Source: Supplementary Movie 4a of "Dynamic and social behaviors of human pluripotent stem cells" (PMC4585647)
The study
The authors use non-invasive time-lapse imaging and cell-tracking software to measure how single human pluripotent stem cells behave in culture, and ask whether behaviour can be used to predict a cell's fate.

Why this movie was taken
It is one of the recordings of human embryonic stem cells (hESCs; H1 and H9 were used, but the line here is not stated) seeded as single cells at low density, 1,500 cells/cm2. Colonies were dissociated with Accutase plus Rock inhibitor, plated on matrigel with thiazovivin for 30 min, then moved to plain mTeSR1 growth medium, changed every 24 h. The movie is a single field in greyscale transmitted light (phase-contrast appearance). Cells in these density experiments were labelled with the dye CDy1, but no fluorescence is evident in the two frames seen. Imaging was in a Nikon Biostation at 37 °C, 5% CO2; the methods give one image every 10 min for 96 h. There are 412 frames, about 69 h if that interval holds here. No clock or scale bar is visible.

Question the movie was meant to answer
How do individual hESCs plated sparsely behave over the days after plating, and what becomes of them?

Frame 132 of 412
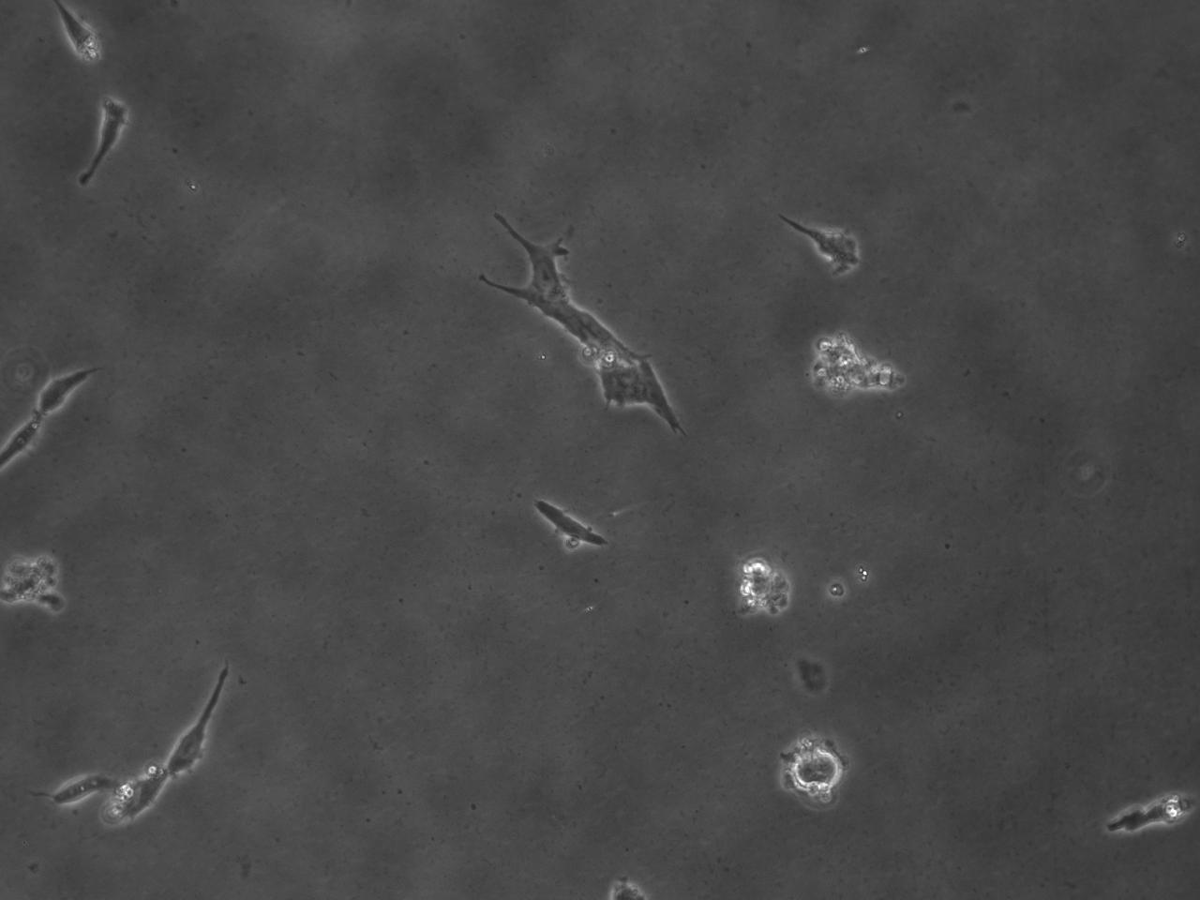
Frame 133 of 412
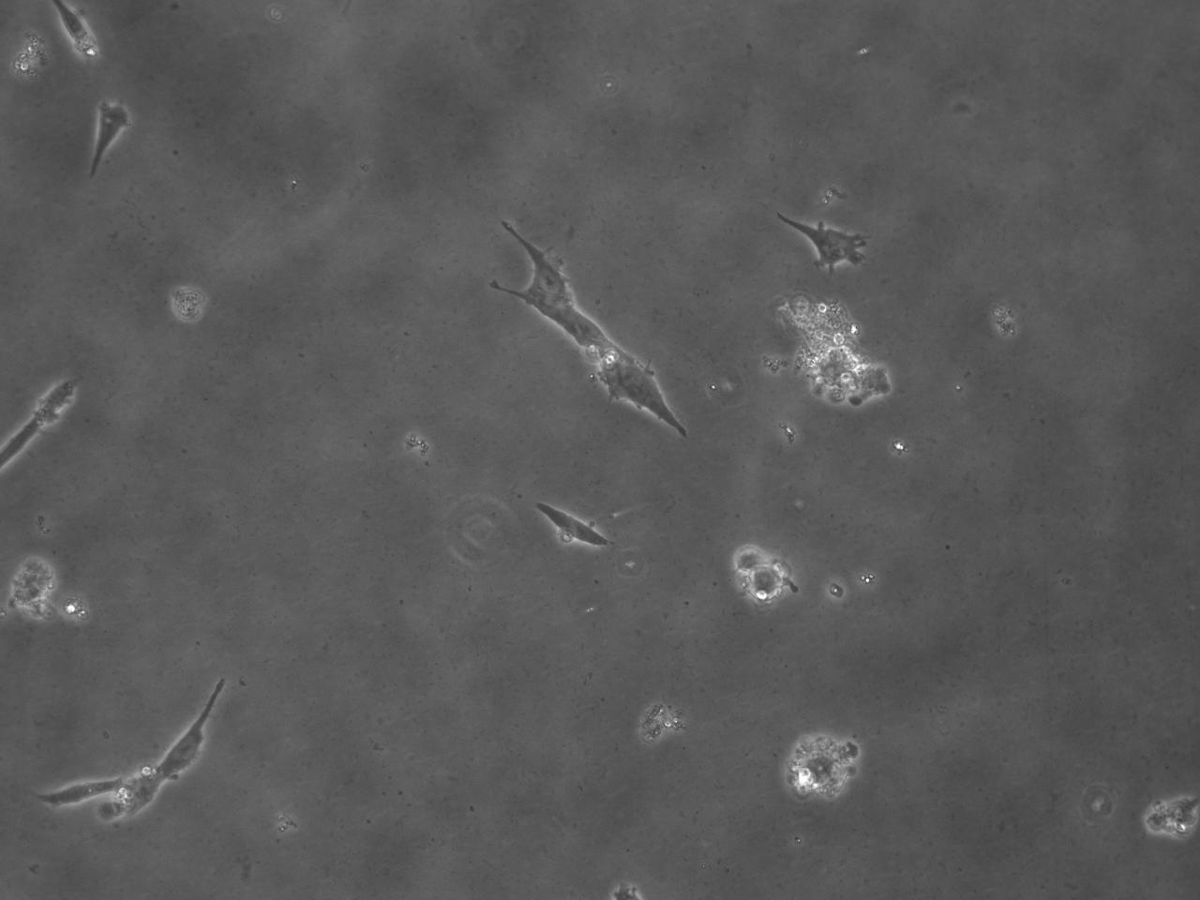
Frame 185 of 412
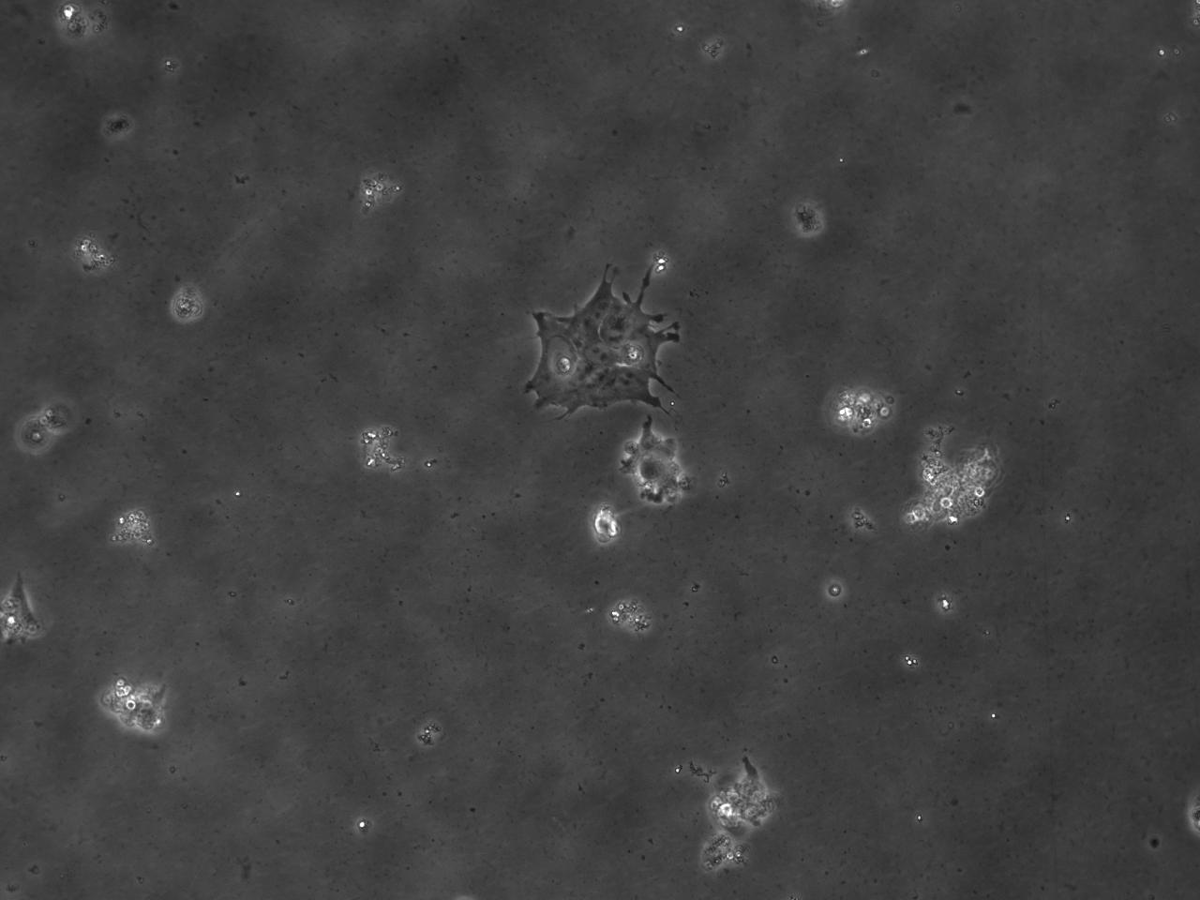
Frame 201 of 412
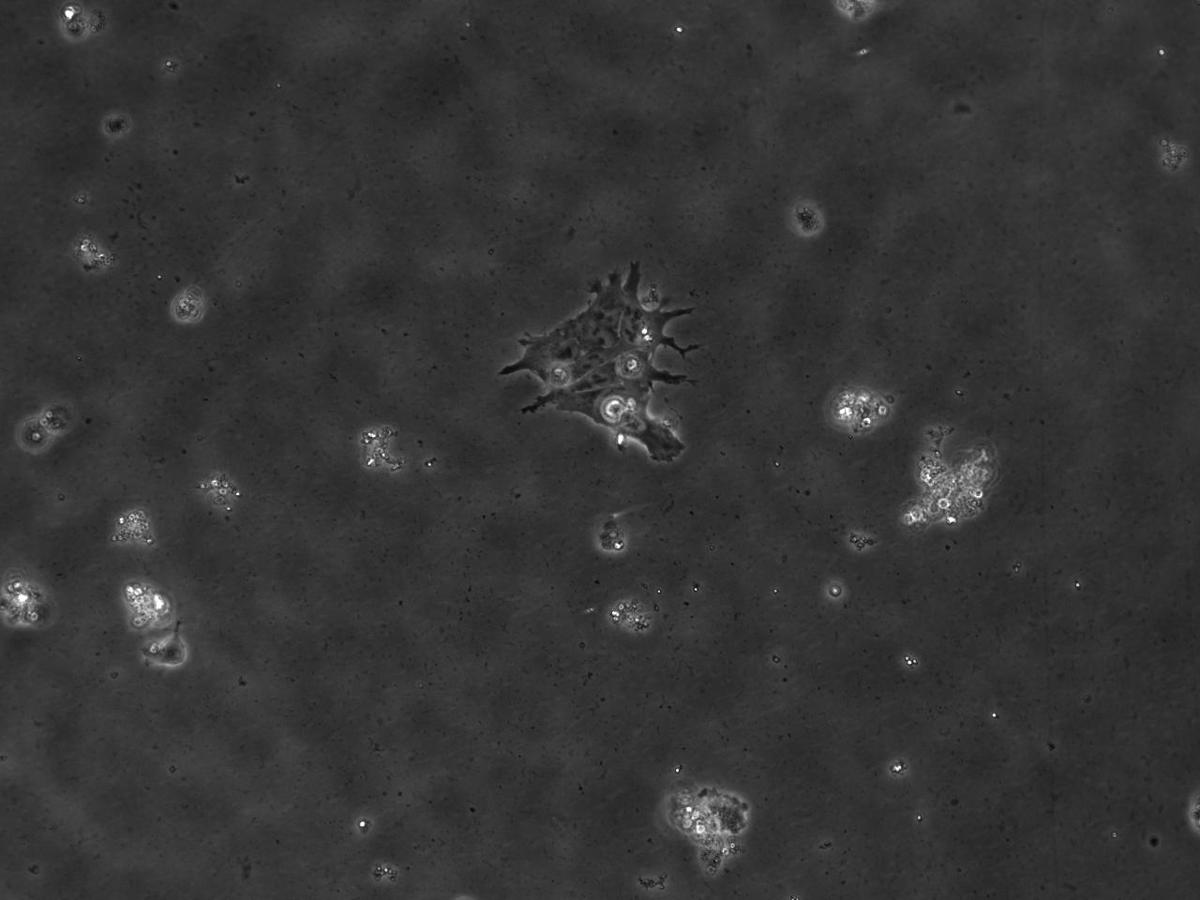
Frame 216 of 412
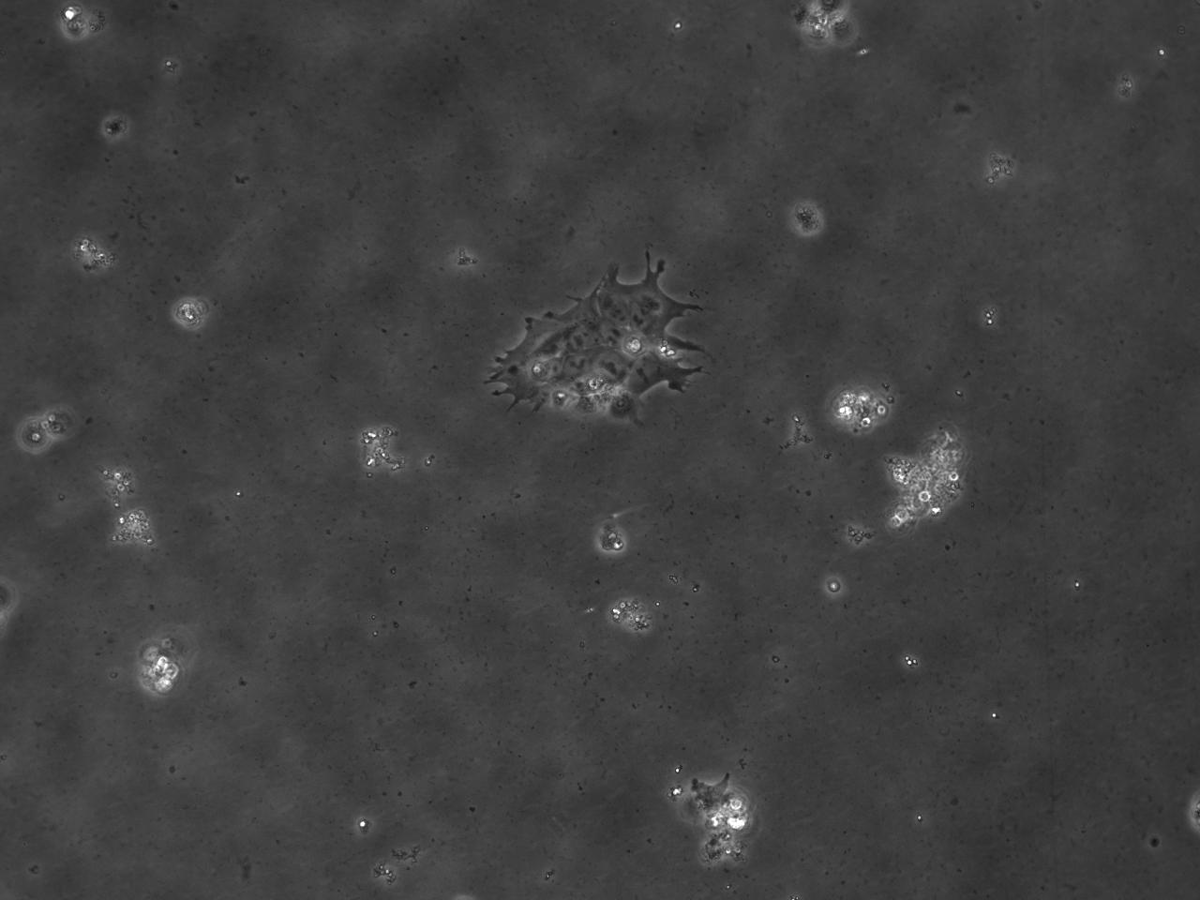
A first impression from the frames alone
The first clearance marks a lasting, field-wide switch from long crawling cells to lobed, blebbing masses. Seen: up to frame 130 most live cells are phase-dark spindles or polygons with long drawn-out processes. From frame 132, and for the next 15 or more nominal hours, most cells outside the central group become lobed, blebbing or round, though at least two remain alive and mobile. The lasting change suggests altered cell mechanics as well as a brief shear injury. Inference: long tails fit low ROCK activity and blebbing fits high ROCK activity, so thiazovivin carry-over may have persisted until the exchange, or fresh medium may have supplied a Rho-activating factor. The background says cells were already moved to plain medium, so carry-over would be unexpected. One right-hand chain contracts 20-30 minutes before the clearance, so the exchange cannot explain everything.

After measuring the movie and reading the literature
Stem cells lose their tails after medium change
After the medium over one field of sparse human stem cells was renewed at about 22 hours, all nine outer cells or cell chains that could be followed lost their long tails, three having begun before the change, but the cause was not tested and the paper's other movies do not agree.

What is missing comes first: no mock exchange, inhibitor add-back or contractility reporter exists, so the cause is untested, and the whole-field observation rests on one field.

Sparse human embryonic stem cells crawl here for most of a day as dark spindles or polygons with long processes. Between frames 131 and 132, about 22 h by the paper's Fig. 1a, loose debris vanishes, as the daily perfusion in Methods would give. Elongated objects, 6-7 per frame just before, fall to 2-4 over two hours and are almost absent from frames 155 to 265. Contrast recovers by about frame 140, so optics cannot account for it.

Nine outer cells or chains could be followed. All nine lose their tails by about frame 165, but three were contracting in the half hour before the exchange. Of the other six, one switched in the first frame, three by frame 136, five by about 144, and the last up to hours later. The lower-left chain stays alive, mobile and lobed to frame 259; a left-edge cell briefly regrows processes; some other lobed objects look dead. The central group also loses its thin processes and later bears blunt spikes, so the first reader's outer-only framing is too narrow. At the second exchange that group shows no immediate change.

Blebbing of dissociated hESCs needs myosin II and is suppressed by ROCK inhibitor, under which cells look stringy (PMC6414319). Loss of residual thiazovivin, or of a conditioned factor, would fit a once-only switch. In Movie 6, whose sorted cells were plated in thiazovivin, both live objects contract when debris clears, though one soon recovers.

Other results go against this. In Movie 3a one two-cell group keeps long processes after an exchange. Movie 2 shows no such switch at its exchange; its blebbing comes at 40-50 min with no visible exchange, and my count did not detect it. Movie 11, a trisomic iPSC line, loses its spindles at 6.5-11 h, before its first clearance at 1010 min. Thus one of three informative exchanges elsewhere repeats the effect, and a similar switch can occur without one.

I give about 40% to wash-out, 30% to perfusion stress, 20% to age or density. Figs 1, 2, S1 and S2 were viewed; Fig. 1a shows the change without comment. What is left as new is the timing around a routine exchange, in one field: a caution for reading survival and motility after 22 h there.

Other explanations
1) Perfusion stress (flow, temperature, osmolality or pH), then death: about 30%. For: strong clearance that also removed some live cells; some masses become inert; 1 of 2 Movie 6 objects recovers within about an hour. Against: onset delayed by up to hours in several units; Movie 3a group unaffected; second exchange in 4a gives no immediate switch in the central group (a larger, more resistant group, so weak). 2) Age- or density-linked loss of spindle form, exchange coincident: about 20%. For: Movie 11 before any exchange; 3 of 9 units early in 4a. Against: elongated objects show no decline before frame 131 and then drop abruptly. 3) Fresh medium supplies a Rho activator: about 5%. Against: no such switch at the Movie 3a, Movie 2 and second 4a exchanges. 4) Selection or optics alone: about 5%. For: a few cells vanish at 132. Against: followed units change individually and contrast recovers.

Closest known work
Nearest opened: PMC6414319 (passages read): dynamic blebbing of freshly plated H9 hESCs on Matrigel in a BioStation IM, abolished by the myosin II inhibitor blebbistatin; it states that ROCK inhibitor suppresses blebbing and that treated cells look stringy. Same: cell type, blebbing, mechanism proposed here. Left as new: only the timing, a loss of tails in attached sparse cells around a routine exchange at about 22 h, in one field. PMC5292706 (not opened, abstract opening only): phenotype and metabolism after ROCK-inhibitor exposure. PMC4585647, the source (opened): shows the field, does not analyse the switch. Four searches showed no title or opening describing a shape switch at medium exchange; that is a limited search.

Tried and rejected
Optics rejected as the cause. No duplicated frames: smallest change after frame 1 is 1.34. A five-movie shape plot gave no output, replaced by a check. The elongation count failed to detect the visible blebbing in crowded Movie 2, so that movie rests on eye only. Counts in 4a include debris, and the by-eye units were not scored blind. Movie 5 cannot serve as an exchange control. Earlier wording that tail loss is locked to the exchange in most cells was dropped: only 1 of 6 units not already contracting switched in the first frame. Movies 1, 3b, 4b, 7-10 and 12 not opened (limit of five).

